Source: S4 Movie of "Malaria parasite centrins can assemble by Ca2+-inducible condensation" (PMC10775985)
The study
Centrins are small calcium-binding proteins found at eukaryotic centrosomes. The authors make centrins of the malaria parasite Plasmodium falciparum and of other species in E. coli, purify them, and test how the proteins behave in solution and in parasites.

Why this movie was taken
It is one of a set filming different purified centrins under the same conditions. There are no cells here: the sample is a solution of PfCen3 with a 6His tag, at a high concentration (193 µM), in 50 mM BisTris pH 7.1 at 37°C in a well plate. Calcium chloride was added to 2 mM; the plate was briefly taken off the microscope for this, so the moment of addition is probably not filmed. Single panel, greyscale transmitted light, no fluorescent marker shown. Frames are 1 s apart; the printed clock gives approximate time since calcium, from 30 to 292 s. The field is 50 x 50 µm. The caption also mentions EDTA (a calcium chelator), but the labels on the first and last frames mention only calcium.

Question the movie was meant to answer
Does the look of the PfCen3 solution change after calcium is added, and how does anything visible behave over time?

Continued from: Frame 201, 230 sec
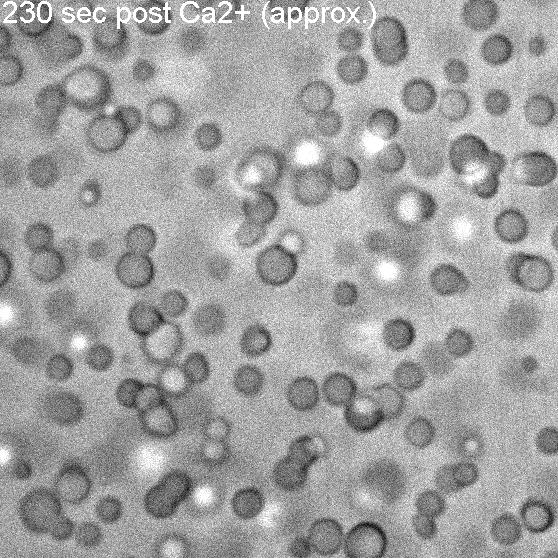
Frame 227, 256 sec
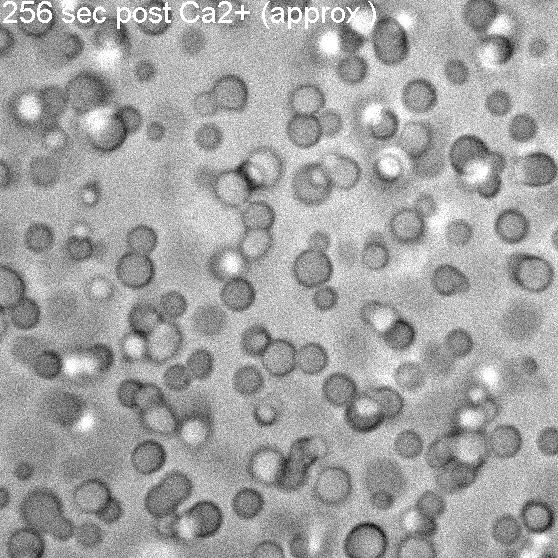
PfCen3 droplets are now crowding the bottom layer and sticking into chains and clusters faster than they can fuse, and new arrivals no longer wet the glass. Left of centre, one bright body becomes a rimmed disc by 243 s, then a darker disc, and keeps drifting with little change in width. Fixed neighbours look much the same throughout, so this is a droplet sinking through focus and staying a sphere. The diffuse patches left by the first arrivals persist below the spheres, so the bottom holds both early wetted caps and later unspread beads.

Adhesion is clear. The roughly 4 µm droplet near the centre moves about 3 µm sideways with a smaller droplet still beside it, and both keep their outlines after 26 s. Another arrival has abutted the disc above left of centre since about 239 s without merging. At lower right, a group of droplets comes down onto a settled pair and forms a cluster.

The lower-left rod keeps its waist, and the top oval holds the same elongated outline, so relaxation has almost stopped. Sticky surfaces with arrested fusion fit a protein phase that has stiffened or gelled since the early fusions, although a persistent fluid film between droplets remains possible.

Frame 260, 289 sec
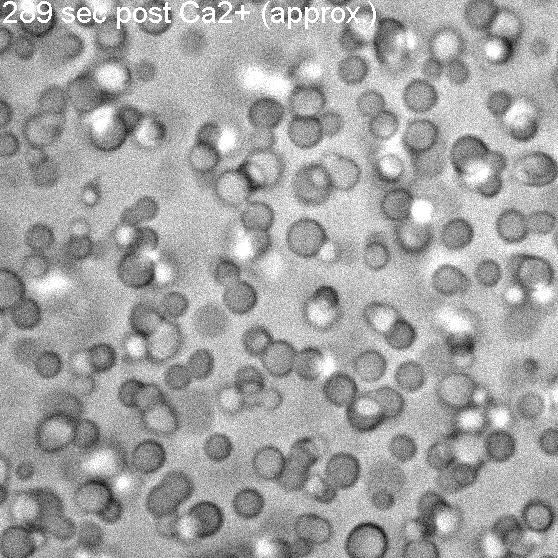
PfCen3 droplets keep settling onto the bottom layer, where they stick and stop without merging. Right of centre, several bright droplets come down around a resident disc at 262–267 s; by 272 s they form a cluster that holds its shape to 289 s. Further down that side, a droplet about 3.5 µm across sinks into focus and stays against the lower-right cluster from 278 s.

Settled droplets show no measurable growth over these 33 s, so the field is now filling mainly by sedimentation. Probably little dissolved PfCen3 remains to feed them, and larger droplets are not visibly growing at the expense of small ones.

Not every droplet is anchored: the large central one moves nearly 3 µm before stopping by 278 s, still with a small neighbour. The lower-left rod keeps its waist nearly two minutes after pairing. Round droplets suggest a liquid origin, but stable joins imply very slow coalescence, through a viscous or gelling interior, or a lasting fluid film.

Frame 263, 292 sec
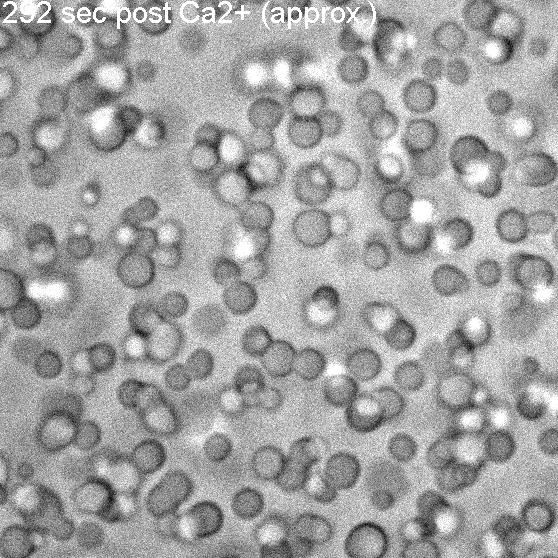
PfCen3 droplets end the movie still sinking out of suspension and joining clusters intact. A haze left of the central droplet sharpens by 290 s, gains a rim by 291 s and is a grey disc about 2.5 µm wide against a settled pair by 292 s. Further left, two overlapping droplets separate into distinct discs beside a cluster. Their centres remain about 2 µm apart, so arrival is fast while fusion, if any, is much slower.

The central droplet had not stopped for good by 278 s, as I wrote: it shifts about 1 µm while its small neighbour swings roughly 35° around it, staying alongside. They probably adhere without being anchored to the bottom. The lower-left rod remains elongated.

Over the movie, PfCen3 changes its behaviour: droplets first fuse within seconds and spread on the glass, then settle as round, sticky beads that neither spread nor merge. This fits liquid condensation followed by rapid stiffening or gelling. Nothing dissolves in view, so reversal by EDTA is not shown; without a pre-calcium frame, calcium dependence remains inferred.

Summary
PfCen3 is the only protein present, so the bodies that appear are probably its own assemblies. Calcium likely fills its EF-hands and exposes hydrophobic surfaces that let molecules self-associate, as in a centrin of the related parasite Toxoplasma (PMC7465447), but binding is not seen here. At 30 s a few 1–2 µm bodies dot a nearly uniform solution. Early droplets are liquid: at 88–92 s two of them fuse and round up within about 4 s, and droplets landing by about 140 s spread on the glass, their bright centres fading to pale discs within about 20 s. Focus was steady from about 127 to 221 s, apart from the droplets themselves, so this paling is wetting; the sudden changes at 221–223 and 227–230 s are focus shifts. Behaviour then slows. A pair touching at 165 s takes about 6 s to become compact, the pair joining at about 174 s becomes a smooth oval that stays elongated, and a lower-left pair joining at about 175 s keeps a waist to the end. Droplets landing near 180 s stay bright and round. From 230 to 292 s droplets sink into chains and clusters intact. PfCen3 thus condenses as a liquid and probably stiffens within about two to three minutes of calcium.

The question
Mostly answered. The solution clearly changes after calcium: it is sparse at 30 s, rich in droplets at 156 and 184 s, and crowded with round, clustered bodies at 226 and 292 s. Fusion and wetting in the first two and a half minutes show liquid condensation rather than irregular aggregation; the later beads adhere without spreading or merging. In this study's separate movies, PfCen3 at 32.5°C leaves broad spread patches beneath round beads, and after EDTA round clustered beads remain. Both fit a liquid that hardens, but they are other samples. The movie does not prove that calcium is the cause, because it has no pre-calcium frame or calcium-free control, and some particles may predate the addition. Sinking also inflates the count near the bottom, so it does not measure condensation rate. Nothing dissolves, so reversal by EDTA is not shown.

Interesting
1. Fusion slows from seconds to minutes. Droplets of a few micrometres rounded within about 4 s near 90 s, yet a similar pair is still waisted at 292 s, about two minutes after joining; its length falls only from about 5.3 to 5.0 µm between 229 and 289 s. Size alone is unlikely to explain this. Ageing condensates elsewhere lose fusion as stronger contacts build up (PMC8924231). I am confident of the slowdown, less of its cause, since a fluid film or pinning could contribute. Photobleaching recovery of labelled PfCen3 at set times, or fusing droplets of known age with optical tweezers, would test it.

2. Wetting is lost as well. Early arrivals become low caps that show only as diffuse patches after the focus shifts, whereas later ones stay near-spherical; some landing near 150–170 s stop part-way, such as a roughly 4 µm disc at lower right-centre. I am fairly confident of the two classes. Glass coated by earlier protein could also resist spreading, so adding aged and fresh droplets to clean and passivated wells, with confocal z-stacks, would separate the causes.

3. Droplet size levels off. Most settled droplets stay near 2–4 µm, perhaps because dissolved protein runs out and arrested fusion prevents coarsening. I am moderately sure, since focus affects measured width. Measuring protein left in the supernatant over time, and varying starting concentration, would test this.

